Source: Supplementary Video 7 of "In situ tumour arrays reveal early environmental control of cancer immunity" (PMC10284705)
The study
The authors seed fluorescent tumour cells into laser-made pores in mouse ear skin, image the resulting microtumours in living animals, and study how T cells are distributed in them and act on them.

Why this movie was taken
It is part of testing a calcium sensor as a readout of T cell attack in vivo. The tumour is a mouse pancreatic cancer line (KPP) carrying human HER2, mTagBFP2 (blue, marks tumour cells) and GCaMP6 (green, brighter when calcium rises). Transferred T cells express tdTomato (red). The host is a nude mouse (a figure legend says Rag2-deficient), 12 days after seeding, given an intravenous bispecific antibody (anti-HER2/anti-CD3) that links T cells to tumour cells. Single-panel live two-photon view. Scale bar 50 µm. The printed clock runs from 0:00:12 to 0:15:51 (h:min:s); its zero relative to the injection is not stated. The methods give one image per 90 s for 45 min, which does not obviously match the clock.

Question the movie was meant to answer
What does tumour cell calcium do over time in the presence of T cells and this antibody, and in which cells?

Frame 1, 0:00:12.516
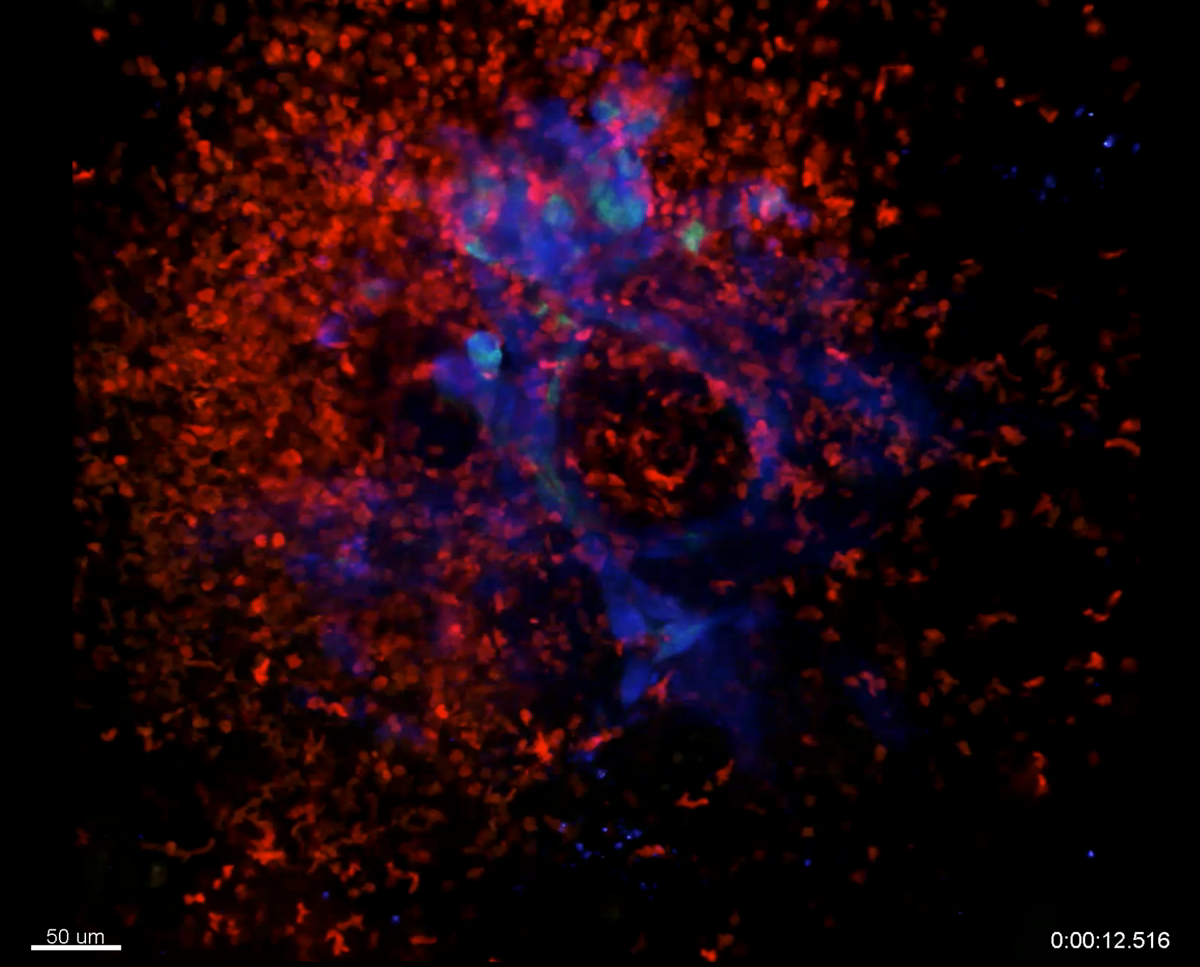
This microtumour is a meeting of two cell populations: HER2-bearing tumour cells, marked by mTagBFP2, and transferred tdTomato T cells. The bispecific antibody bridges CD3 on a T cell to HER2 on a tumour cell, so the T cell can engage its target whatever its own receptor recognises. In other systems, an engaged killer T cell releases perforin and granzymes at the contact. Perforin pores let extracellular calcium flood into the target, which GCaMP6 should report. The experiment asks which tumour cells undergo such rises, and whether they are brief or sustained.

T cells already heavily infiltrate the tumour. On one flank they are rounded and packed almost edge to edge, while on the other they are sparser and often elongated, a shape typical of crawling cells. The tumour cells form a dense cluster and thinner strands around rounded hollows, possibly hair follicles or remnants of the pores.

Calcium signal is uneven: most tumour cells show little GCaMP6, but several in the cluster, and a compact, rounded cell beside the smaller hollow, are bright. Many of these lie near T cells, but crowding makes proximity weak evidence of attack. One frame cannot separate a perforin-driven rise from spontaneous signalling, dying cells or higher sensor expression.

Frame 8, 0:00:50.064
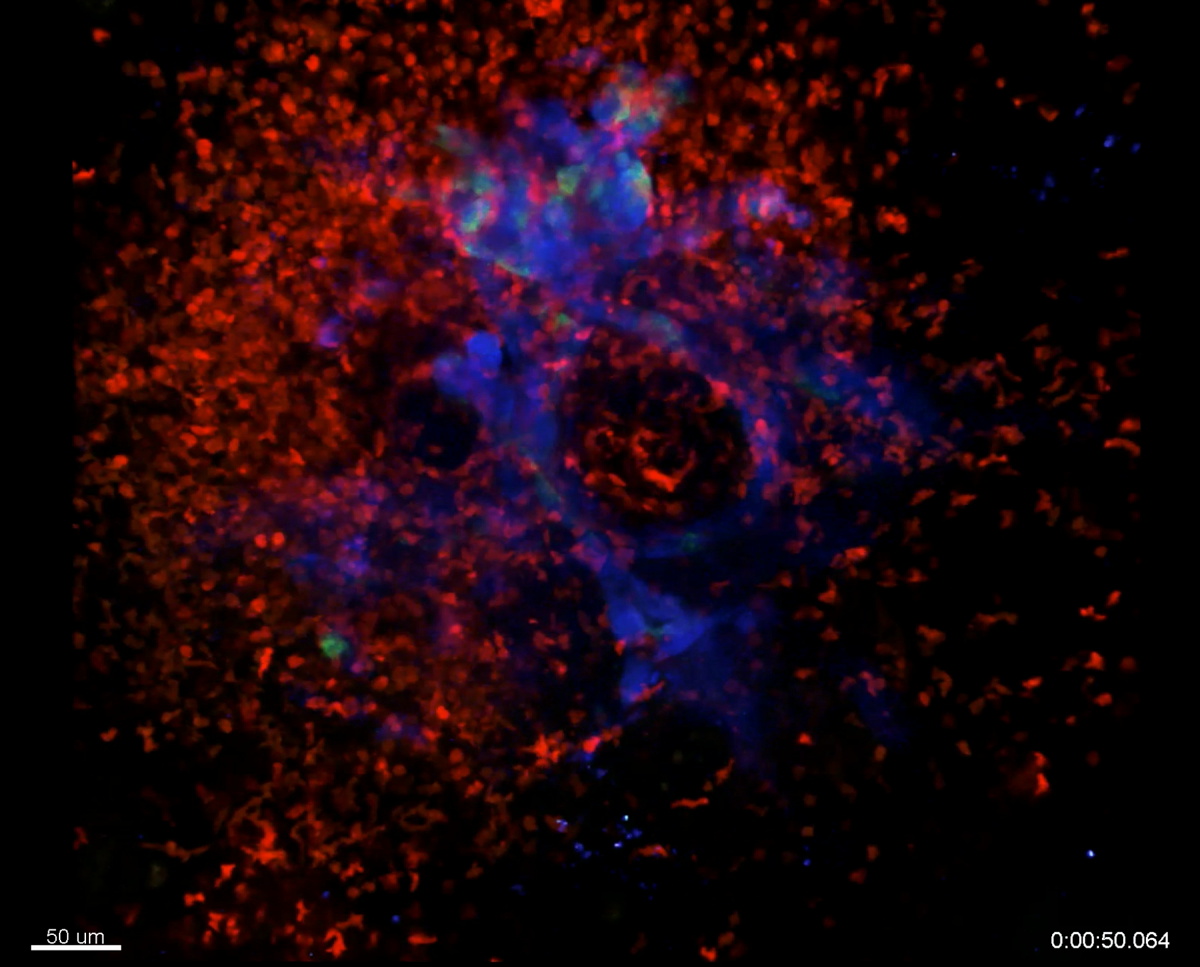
Individual tumour cells are switching between low and high calcium, so much of the earlier uneven pattern was transient signalling. The clearest case is the rounded cell beside the smaller hollow. It loses nearly all its GCaMP6 signal but keeps its mTagBFP2 and position, so it has probably cleared or re-stored its calcium with its membrane intact. That makes high sensor expression or terminal calcium overload unlikely explanations for its earlier brightness.

Meanwhile, a cell on the T cell-rich flank, dark before, becomes bright, and the active cells within the main cluster and along its edge change. An elongated part of the strand over the large hollow also brightens. These scattered rises suggest separate local triggers more than a tumour-wide wave.

Most T cells hold their places. Brief perforin hits followed by membrane repair would fit, but so would spontaneous signalling. The changes appear in a single step, so rise and decay times are unresolved.

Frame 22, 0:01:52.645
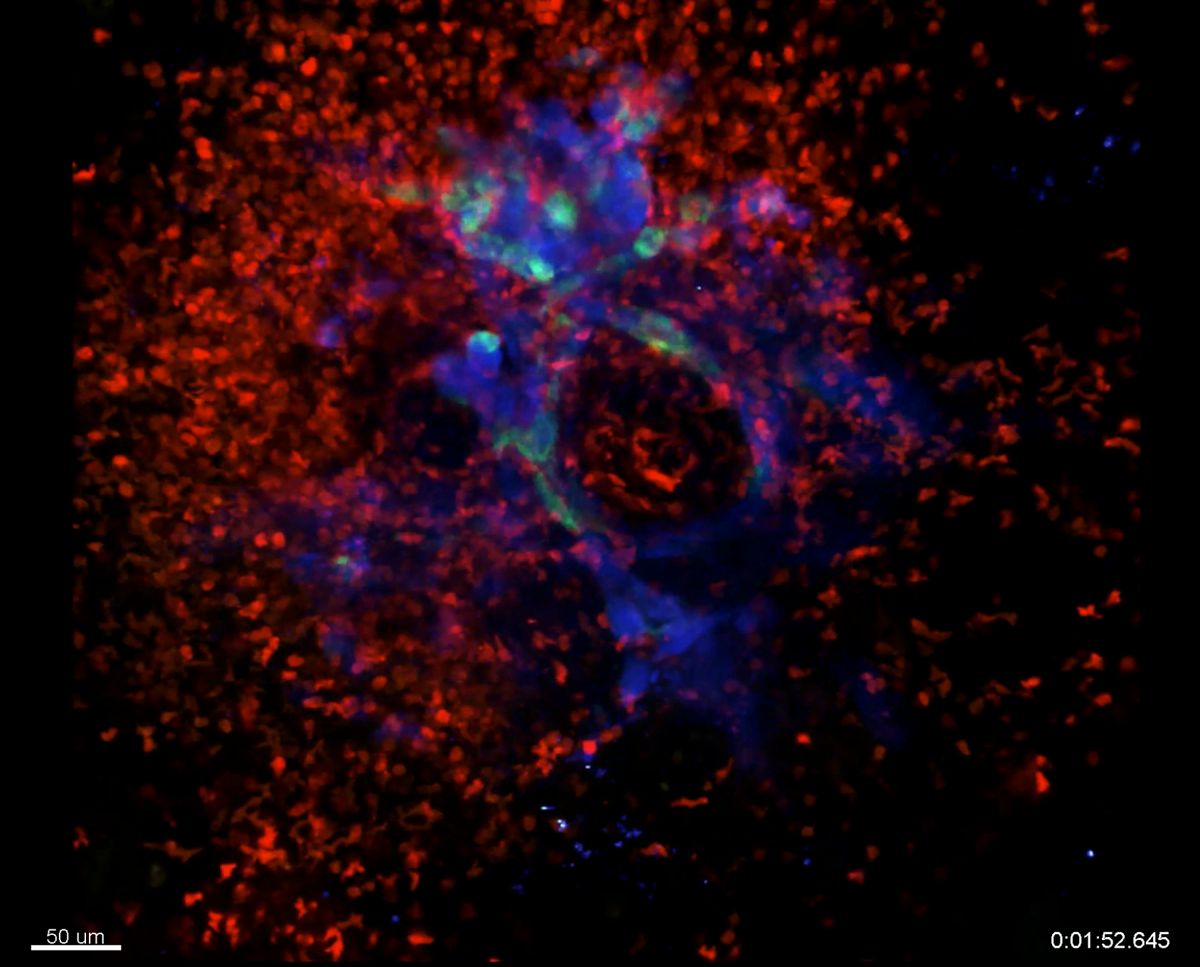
Calcium is now rising in many tumour cells at once, and neighbouring cells share the change. Stretches of the strand lining the large hollow become GCaMP6-bright on two sides, along with cells along the adjoining edge of the main cluster and a compact cell inside it. This weakens my earlier preference for separate local triggers. Connected cells may be passing a signal on, through gap junctions or released ATP, perhaps after a T cell hit. However, the rises appear in a single step, so no origin or direction can be read.

Activation is not uniform: a large cell at the cluster's far edge dims, and the bright cell on the T cell-rich flank goes dark while keeping faint mTagBFP2. The rounded cell beside the smaller hollow brightens again, mostly on one side. Its recovery and second rise fit repeated sublethal perforin hits or intrinsic oscillation better than progressive death. T cells show no matching redistribution, so new arrivals probably did not drive the rises.

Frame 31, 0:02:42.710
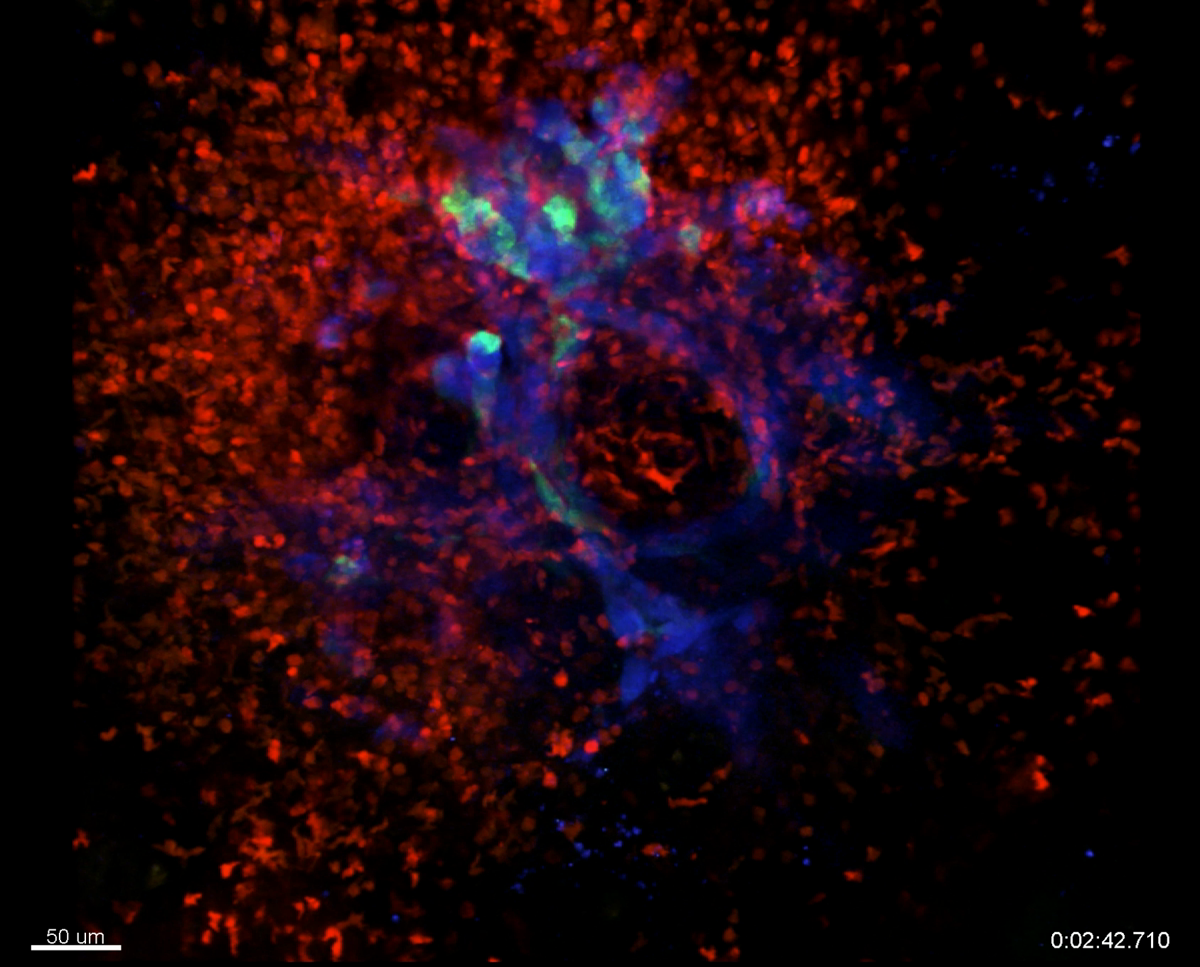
Tumour cells now separate into two calcium patterns: most pulse and recover, while one stays high. The rounded cell beside the smaller hollow loses its GCaMP6 signal and regains it on the same side, its third bright episode. This repetition without visible loss of mTagBFP2 favours intrinsic oscillation or repeated survivable perforin hits. The compact cell inside the cluster instead brightens further and remains bright, so calcium entry may be outpacing clearance, though missed dips between images are possible.

The shared rise in the strand breaks up. Both sides of the large hollow dim, but only the side nearer the smaller hollow clearly rises again, which weakens my suggestion of relayed signalling. In the cluster, the far-edge cell reactivates as the outer lobe falls quiet.

T cells remain densely embedded, with only local shifts, so no new arrival clearly explains a given rise. Each image stays up for about 37 s of clock time, so a rise seen in only one image lasts less than about 75 s if the clock is right. In melanoma cells, perforin-dependent rises last about 30 s (median) and most targets survive (PMC8410835), so these pulses are short enough to be survivable hits, though intrinsic signalling can be as brief.

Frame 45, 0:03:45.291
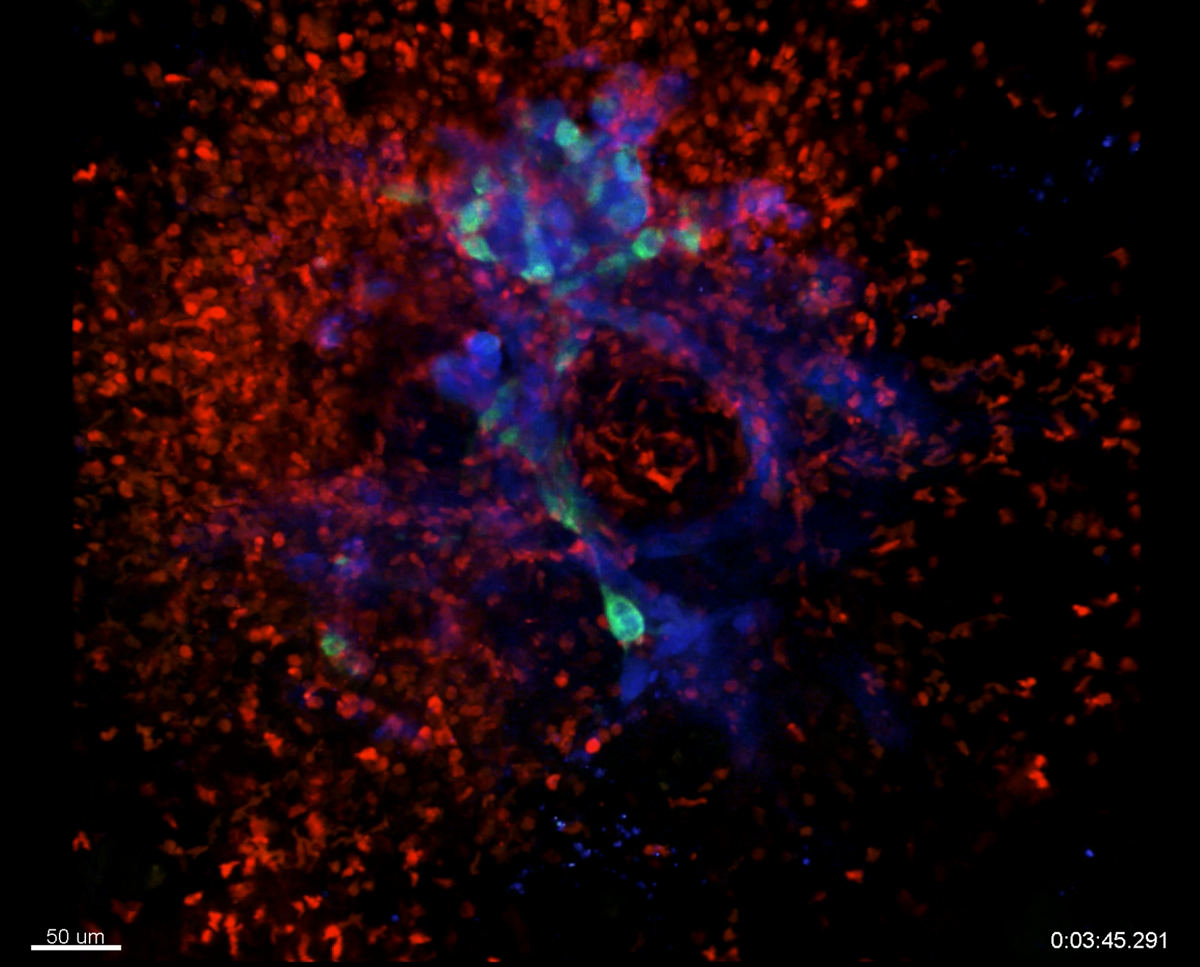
The tumour's calcium activity passes to a largely different set of cells, and the one apparently sustained rise ends. The compact cell inside the cluster loses its GCaMP6 signal while mTagBFP2 remains at its position, so my separation of "pulsing" and "staying high" cells was premature: its rise was probably just longer. The rounded cell beside the smaller hollow also falls quiet for a third time, again keeping its marker, which supports recovery over lysis.

New rises appear in small cells around the cluster's margin, in several cells of the strand between the hollows, and in a teardrop-shaped cell below the large hollow. That cell's GCaMP6 forms a bright rim around a dimmer centre, probably cytosol around a sensor-poor nucleus. Its calcium is high, but its outline is intact. The isolated tumour cell among the T cells that fired at 0:00:50 fires strongly again.

Few T cells surround the teardrop cell, so firing is not confined to crowded tissue. T cells do lie against its side and lower tip, however, and did so before it fired, so one of these contacts could have delivered a perforin hit; spontaneous signalling remains possible. The switch occurs in one step, hiding any spread between cells.

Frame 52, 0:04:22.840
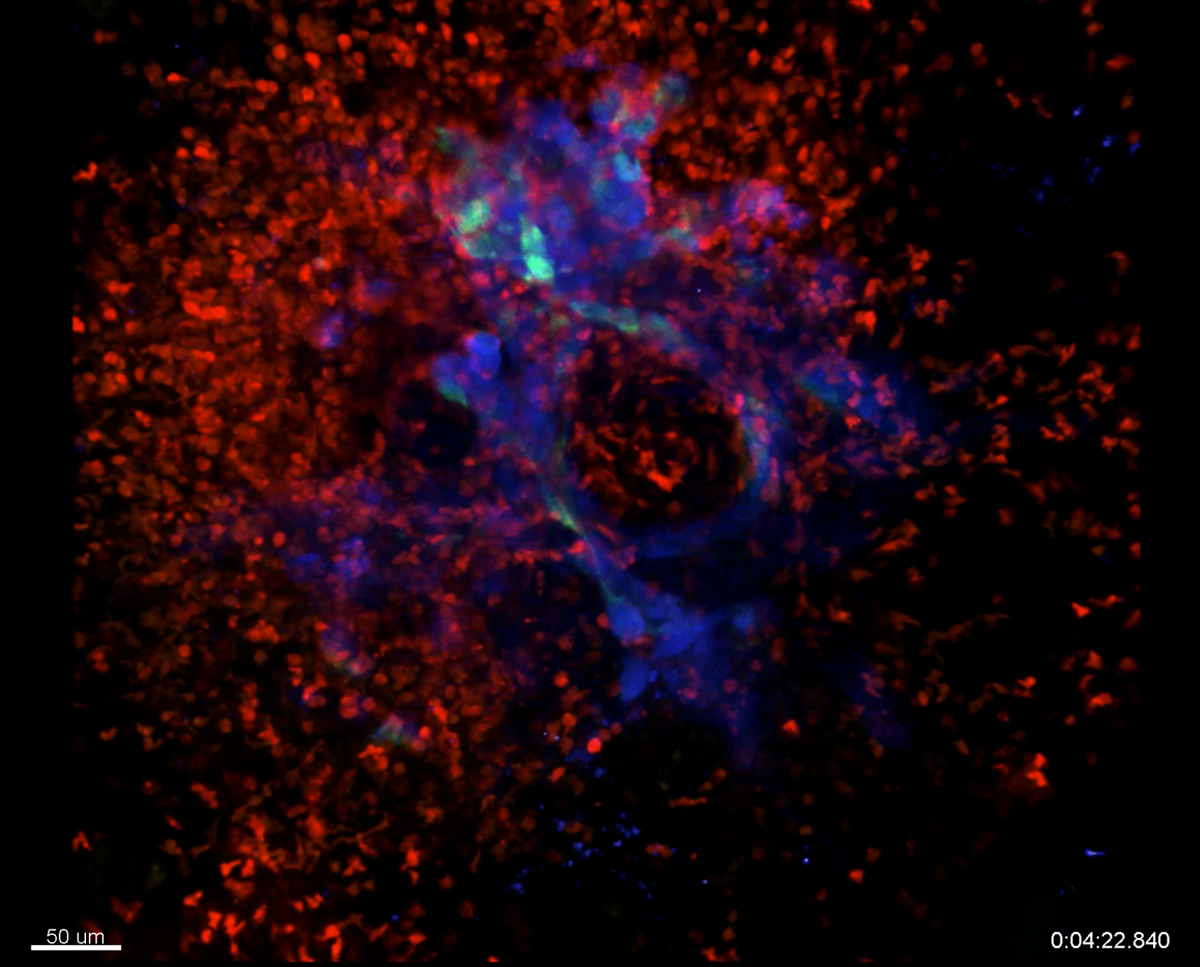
The tumour's calcium activity moves again, and the teardrop-shaped cell recovers from its high-calcium state. Its GCaMP6 signal falls to near background while mTagBFP2 still fills its body, arguing against gross membrane rupture and for calcium being pumped out or re-stored. The small cells around the cluster's margin mostly fall quiet as well.

Two sites in the cluster remain active: one on the T cell-rich side, and one at the lower edge, where the signal intensifies and now fills an elongated area. Either their rises outlast one imaging interval or they have fired again unseen. The strand brightens along the upper and far sides of the large hollow as most of the stretch between the hollows dims. This second shared rise modestly revives the idea of local coupling, though a common trigger would look the same.

Beside the smaller hollow, only a faint edge signal returns. T cells show no matching rearrangement, so the trigger, perforin or intrinsic signalling, remains unresolved.

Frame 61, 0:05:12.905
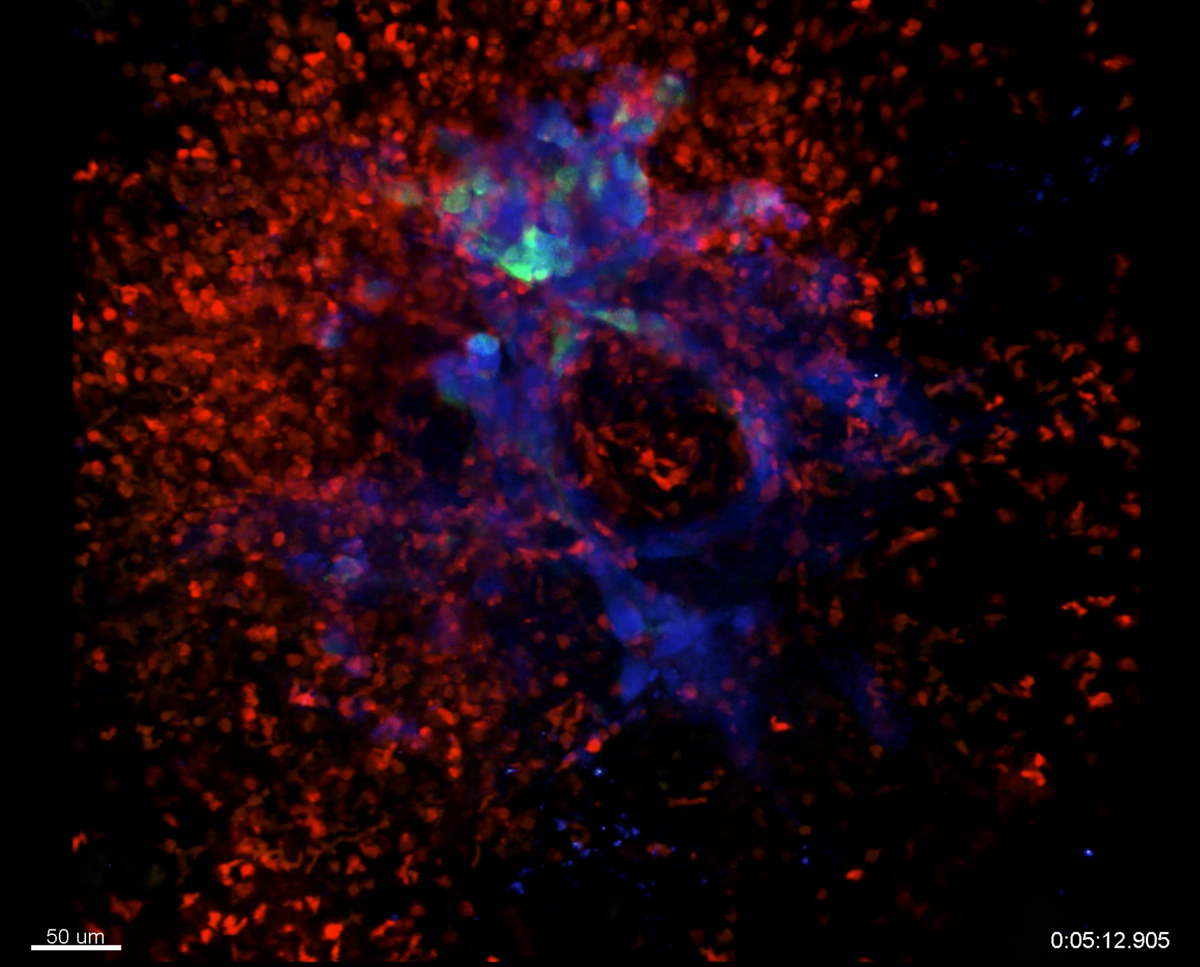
The cluster's lower edge switches off and then fires again over a wider area, now involving several adjoining tumour cells. Both sites that were active there go quiet first, leaving GCaMP6 signal in thin processes along the border facing the T cell-rich flank and in the adjoining strand, while a cell in the cluster's outer lobe flares and then dims. The next rise fills a compact group where one such process meets the edge. This order would fit calcium activity passing from the process to its neighbours, but two steps cannot establish that, and a shared trigger would look similar. The visible dip favours repeated firing over one long rise at this edge.

Weaker rises also appear in scattered rounded cells across the cluster, some with a rim brighter than the centre, and at the outer end of the rounded cell beside the smaller hollow. On the T cell-rich flank, a small isolated tumour cell rises and then dims, keeping its mTagBFP2, so it recovers without neighbours of its own kind lighting up. The strand quiets on the large hollow's far side.

T cells shift only locally, so these rises still cannot be assigned to individual perforin hits.

